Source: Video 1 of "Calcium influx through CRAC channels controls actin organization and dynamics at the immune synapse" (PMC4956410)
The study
The authors let human T cells settle on glass coated with anti-CD3 antibody, which stimulates the T cell receptor so that the cell spreads and forms a contact resembling an immune synapse. They ask where CRAC calcium channels are located at this contact, and how calcium entry and the actin cytoskeleton relate to each other there.

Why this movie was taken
It is part of the basic description of the two CRAC channel components. A live Jurkat T cell expresses mCh-STIM1 (calcium sensor of the endoplasmic reticulum) and Orai1-EGFP (pore-forming channel subunit in the plasma membrane). Left panel: STIM1 in grey. Middle: Orai1 in grey. Right: merge, STIM1 green and Orai1 red, so overlap looks yellow. TIRF microscopy shows only about the 200 nm nearest the glass. External calcium is 0.8 mM according to the matching figure. Imaging generally began 3–7 min after cells were loaded. Frames are 5 s apart, 60 frames (about 5 min); no clock is printed. Scale bar 5 µm.

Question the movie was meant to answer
How are STIM1 and Orai1 distributed over the contact area, and does their distribution or overlap change with time?

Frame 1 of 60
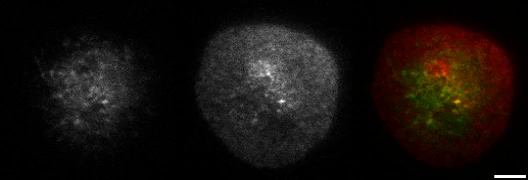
The Jurkat cell has already spread on anti-CD3 into a rounded contact about 23 µm across, and its two CRAC channel components occupy different parts of it. From other work, T cell receptor signalling through PLCγ produces IP3, which empties the endoplasmic reticulum (ER) of calcium. STIM1 senses the loss, oligomerises, and accumulates where ER lies within tens of nanometres of the plasma membrane. There it traps and opens Orai1, and the calcium that enters sustains NFAT activation. The movie asks where the partners meet at this synapse, and whether that changes.

Orai1 extends diffusely to the cell edge, as expected for a mobile plasma membrane protein. STIM1 is confined mostly to the inner contact as a mottled network with faint peripheral strands, so the ER close to the membrane probably avoids the outer rim, where spreading T cells build a dense actin lamellipodium (not labelled here). One bright central punctum contains both proteins, a candidate ER–plasma membrane junction with trapped channels. The brightest Orai1 patch nearby holds comparatively little STIM1; it may be Orai1 in vesicles just beneath the membrane. With few shared puncta, store depletion may be only partial, but calcium itself is not reported.

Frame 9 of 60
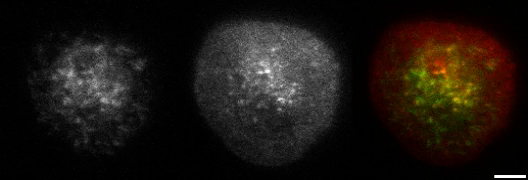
Within about 40 s, STIM1 and Orai1 begin gathering together across the inner contact. STIM1's fine mottling gives way to brighter, coarser clumps, and several new Orai1 puncta appear, many overlapping or beside STIM1. STIM1 signal over the footprint is already over a third higher than at the start, and the match between the two fine patterns rises clearly at 35 s. The likely cause is deeper store depletion: STIM1 oligomerises, becomes trapped where ER meets the plasma membrane, and captures diffusing Orai1. ER moving closer to the glass could also brighten STIM1, but would not by itself cluster Orai1. Slight defocus just before 35 s hides the onset.

The shared punctum from the start fades between 10 and 30 s, but this follows the same defocus, and a shared spot returns within half a micrometre of that place at 35 s. That junction has therefore probably lasted, with other shared spots forming around it.

Clustering remains inside the contact: the outer rim keeps diffuse Orai1 and little STIM1, while the cell's footprint grows by only a few per cent. The Orai1-rich patch still lies in a STIM1-poor gap, but has narrowed to two spots, one with a faint STIM1 spot beside it. A vesicle pool remains possible; small young junctions are an alternative.

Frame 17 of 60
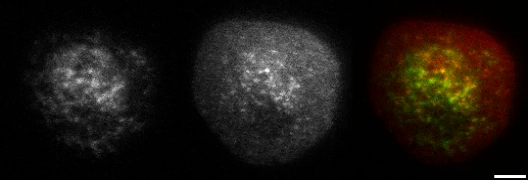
STIM1 and Orai1 now share more of the inner contact, so channel trapping has probably spread to further ER–plasma membrane junctions. Overlap that was strongest on one side at 40 s now also partly surrounds the Orai1-rich patch, where Orai1 puncta appear alongside a partial ring of STIM1. The clearest shared puncta come about 60–70 s into the movie. Their sudden sharpening and later softening follow focus drift, so neither shows rapid assembly or loss of complexes. The overlap itself survives the softening: the two patterns match as well at 80 s as at 65 s.

From about 50 s, small puncta carrying both proteins also appear outside the inner contact and creep toward the cell centre, at roughly 1 µm per minute. They come from several sides while the edge stays put, so junctions are probably being carried inward, perhaps with ER coupled to retrograde actin flow (actin is not labelled).

STIM1 also forms short oblique strands on one side of the inner contact by 75–80 s, some overlapping Orai1. These may be ER tubules, perhaps drawn along microtubules, which are unlabelled. Of the bright Orai1 pair inside the STIM1-poor gap, one member now overlaps a distinct small STIM1 spot, so it is more likely a junction than a vesicle; the other has only weak STIM1. The rim stays largely STIM1-poor.

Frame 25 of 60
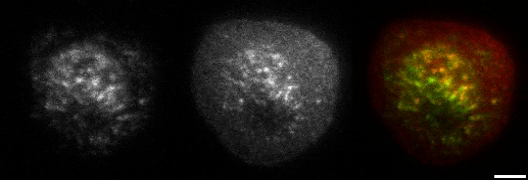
Over 80–120 s, more Orai1 collects with STIM1 around the inner contact, consistent with continued channel trapping at ER–plasma membrane junctions. By 95–100 s, Orai1 puncta stand out along both the upper border and the oblique STIM1 strands; sharper focus contributes, but many remain distinct afterwards. At 120 s, Orai1 itself forms short lines within the strand region, so some junctions may be elongated along ER tubules, although closely spaced puncta would look similar.

Junctions also reach the inner contact from outside. Shared puncta in the peripheral zone move centripetally from nearly all sides, most at about 0.8–1.5 µm per minute, while puncta already inside barely move. One can be followed inward from roughly 2 µm inside the cell edge. STIM1 and Orai1 travel together, so ER and plasma membrane components stay coupled in transit. Retrograde actin flow is the likely motor: in Jurkat cells on supported bilayers it carries receptor clusters inward and slows toward the centre, though its mean speed there is faster, about 5 µm per minute (PMC2912367).

Below the cluster lies an Orai1-poor zone. Its core has lost about a fifth of its Orai1 since the start, while STIM1 there holds steady; only its outer part dims slightly in both. Lifting of the membrane could explain the outer part, but the core suggests local Orai1 depletion or exclusion. The surrounding edge stays attached.

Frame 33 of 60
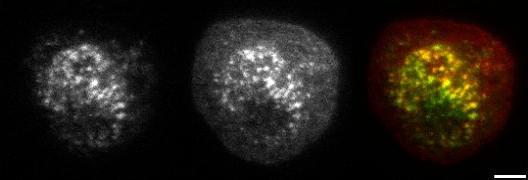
STIM1 and Orai1 become more closely matched between 120 and 160 s, consistent with channels still being trapped at ER–plasma membrane junctions. The gain survives comparison of the sharper moments: Orai1 at 145 and 160 s is denser than at 125 s along the arc above the STIM1-poor gap and at the outer end of the strand region, and both sites carry STIM1. The strand region now looks like rows of short streaks and puncta containing both proteins, so junctions probably recur along ER tubules. Shared puncta also continue down the flank of the Orai1-poor zone, and a large spot with both proteins has become established near the middle.

Puncta from the periphery keep moving inward and slow as they near the border of the inner contact. The one followed from near the rim has travelled about 2 µm and is about to join it. The border thus seems to be where inward-moving junctions collect as well as a place where channels are trapped.

The Orai1-poor zone keeps a diffuse STIM1 signal while Orai1 remains low. Simple lifting should dim both, so local Orai1 depletion gains some support, though thicker ER just above a raised membrane could also contribute.

One member of the Orai1 pair still sits on a STIM1 spot while the other shows little, so both look like small sites within a STIM1-poor gap, only one a clear junction. The rim remains STIM1-poor.

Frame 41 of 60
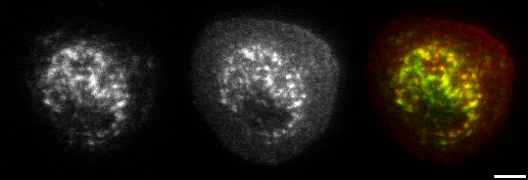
STIM1 and Orai1 now concentrate increasingly along the border of the inner contact. Between 160 and 200 s, shared puncta fill in along the flank opposite the strand region, and those beside the Orai1-poor zone join into a curved chain, clear by 175 s and persisting through focus changes. The chain is built at least partly by transport: puncta bearing both proteins move in from the periphery below it at about 1 µm per minute and stop along it. Scattered STIM1 outside the border thins on the same side, as expected if peripheral ER is being swept inward, possibly by actin flow (unlabelled). STIM1 inside the zone's core changes little.

The deepest part of the contact has meanwhile stopped gaining Orai1, so growth has shifted from the centre to the border. Toward the middle, STIM1 forms a bright, elongated band by 195–200 s. Its brightest spot also carries strong Orai1, so it probably includes a large junction, with STIM1-rich ER extending from it.

The Orai1-poor zone needs refining: its STIM1 signal persists mainly on the central side, whereas its outer part is dim in both proteins. That part again fits a raised membrane, though local exclusion remains possible. The cell's footprint hardly changes.

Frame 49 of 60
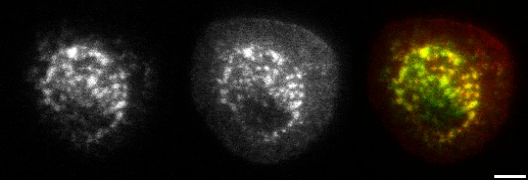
STIM1 and Orai1 consolidate at junctions they already share, with the clearest gain along the border of the inner contact. At the border's upper end, a patch containing both proteins is brighter and more compact by 235–240 s, consistent with small STIM1 clusters merging or one junction enlarging and trapping more Orai1. Softer focus around 215–220 s dims the clusters temporarily, but they return in the same places, so this was not disassembly.

Shared puncta outside the border still travel inward, at about the same speed as before, so part of the border's gain is probably delivery from the periphery. The border does not collapse toward the centre with them, which suggests that whatever moves the junctions weakens there.

In the strand region, Orai1 resolves into closely spaced puncta, many matched by STIM1, which favours repeated small junctions over continuous elongated ones. STIM1's central band keeps its brightness, and its main spot has held both proteins for over a minute and a half, so this is a durable site.

The Orai1-poor zone persists inside the curved chain of shared puncta, with STIM1 still diffuse on its central side; raised membrane and local exclusion both remain possible. One member of the Orai1 pair still overlaps STIM1, and the rim stays STIM1-poor. Junctions are therefore being remodelled and supplied within a stable territory.

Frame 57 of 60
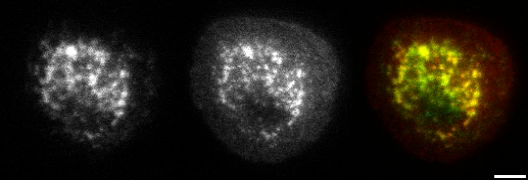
STIM1 and Orai1 no longer match more closely, but they have not stopped accumulating. The overlap of their fine patterns has been level since about 225 s, while the upper border of the inner contact continues to brighten in both proteins, STIM1 more than Orai1. The compact shared patch there persists throughout 240–280 s, and the bright spot near the middle has lasted more than two minutes, so some ER–plasma membrane contacts are long-lived. A few shared puncta still drift inward from the periphery.

Elsewhere junctions are less stable: the curved chain beside the Orai1-poor zone loses its continuity in both proteins, leaving a flank segment separated from the lower puncta, with the gap present from about 260 s. Because both channel components thin there together, the local junctions probably moved or came apart, though softer focus around 260–265 s obscures the timing. The lower puncta themselves strengthen.

STIM1 between the remaining clusters opens into a looser mesh with dark gaps, suggesting that ER tubules are being remodelled. Orai1 depletion beneath diffuse STIM1, the STIM1-poor rim and the footprint all persist. The junction network thus looks close to its final pattern, with recruitment continuing mainly at the upper border.

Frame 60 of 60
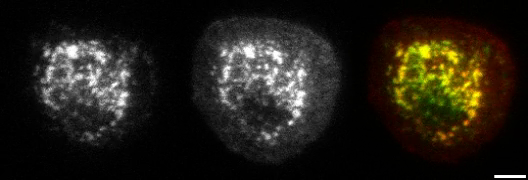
STIM1 and Orai1 hold their shared territory through these last 15 s. Both resolve into crisper puncta and short linked segments at 290–295 s, but at sites already occupied at 280 s, so sharper focus explains this better than a burst of trapping; a slow gain at the upper border cannot be separated from it over so short a time. The upper-border patch and the flank cluster persist in both proteins, and small shared puncta still trace a broken path around the Orai1-poor zone.

The Orai1 pair is distinct again inside its STIM1-poor gap. One member has had a STIM1 spot on or beside it for most of the movie, so it is probably a small junction; the other remains Orai1-rich with little STIM1 and could still be a vesicle held beneath the membrane, though only a membrane or vesicle marker could show that.

Over five minutes, then, the channel components increasingly overlap within the inner contact, joined by puncta carried in from the periphery, while the rim keeps diffuse Orai1 and little STIM1. Calcium entry is probably concentrated at these inner junctions. Actin flow might both carry junctions inward and keep ER from the rim: in another cell of this study with labelled actin, STIM1 fills the area inside a bright actin ring. Neither calcium nor actin is imaged here.

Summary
When T cell receptor signalling empties the ER, STIM1 oligomerises, collects where ER touches the plasma membrane, and traps and opens Orai1 (known from other work). This Jurkat cell had already spread when filming began, with diffuse Orai1 reaching the edge, mottled STIM1 confined mainly to the inner contact, and one prominent shared punctum. By 40–80 s both proteins were clustering together centrally. From about 50 s, shared puncta outside the inner contact also moved centripetally, at about 1.2 µm per minute, and collected at its border. By 160 s many puncta were shared, especially in an arc at the upper border and in the strand region. By 240 s these outlined much of the inner contact, including a curved chain around an Orai1-poor zone. That chain had partly broken by 280 s, while the upper border was still brightening. STIM1 over the footprint rose about 2.5-fold and Orai1 about 1.4-fold, with footprint area nearly constant. Focus drift altered sharpness, but the gain in overlap outlasted it. Trapping at ER–plasma membrane junctions, plus inward transport of junctions, is the likely cause. Calcium, ER content and actin were not imaged.

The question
STIM1 and Orai1 concentrate together in puncta within the inner contact, while the rim holds diffuse Orai1 and little STIM1. Their overlap increases: the correlation of their fine patterns is about 0.4 at 0 s (frame 1), 0.64 at 80 s (frame 17), 0.81 at 160 s (frame 33) and 0.86 at 240 s (frame 49), then level to 295 s (frame 60); shifting one pattern against the other abolishes it. Distribution changes too: the centre gains first, then the border, partly supplied from the periphery. Overlap remains incomplete, notably where diffuse STIM1 lies over little Orai1, and at one Orai1-rich spot in a STIM1-poor gap. The movie answers the question clearly for this cell, but only partly in general: it shows one cell and misses initial spreading.

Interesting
1. Shared peripheral puncta move inward from most sides and stop at the border, while inner puncta barely move radially. Retrograde actin flow may drag ER–plasma membrane junctions until it weakens at the border. Confidence: high for motion, moderate for cause. Test: image actin with STIM1 and Orai1, then arrest flow with latrunculin or jasplakinolide.

2. An Orai1-poor zone, faintly present at 0 s, loses about a quarter of its core Orai1 by 150 s while STIM1 there holds, and becomes bordered by shared puncta. Orai1 may be drained or excluded, or the membrane raised beneath thick ER. Confidence: high that it persists, low on cause. Test: a uniform membrane dye with interference reflection or variable-angle TIRF.

3. Diffuse Orai1 dims by about a quarter along the upper rim, next to the brightening border, but hardly at the lower rim. Trapping may drain the nearby mobile pool; uneven illumination and bleaching could also do it. Confidence: low to moderate. Test: bleach-corrected intensities, photoactivated rim Orai1, and an Orai1 mutant that cannot bind STIM1.

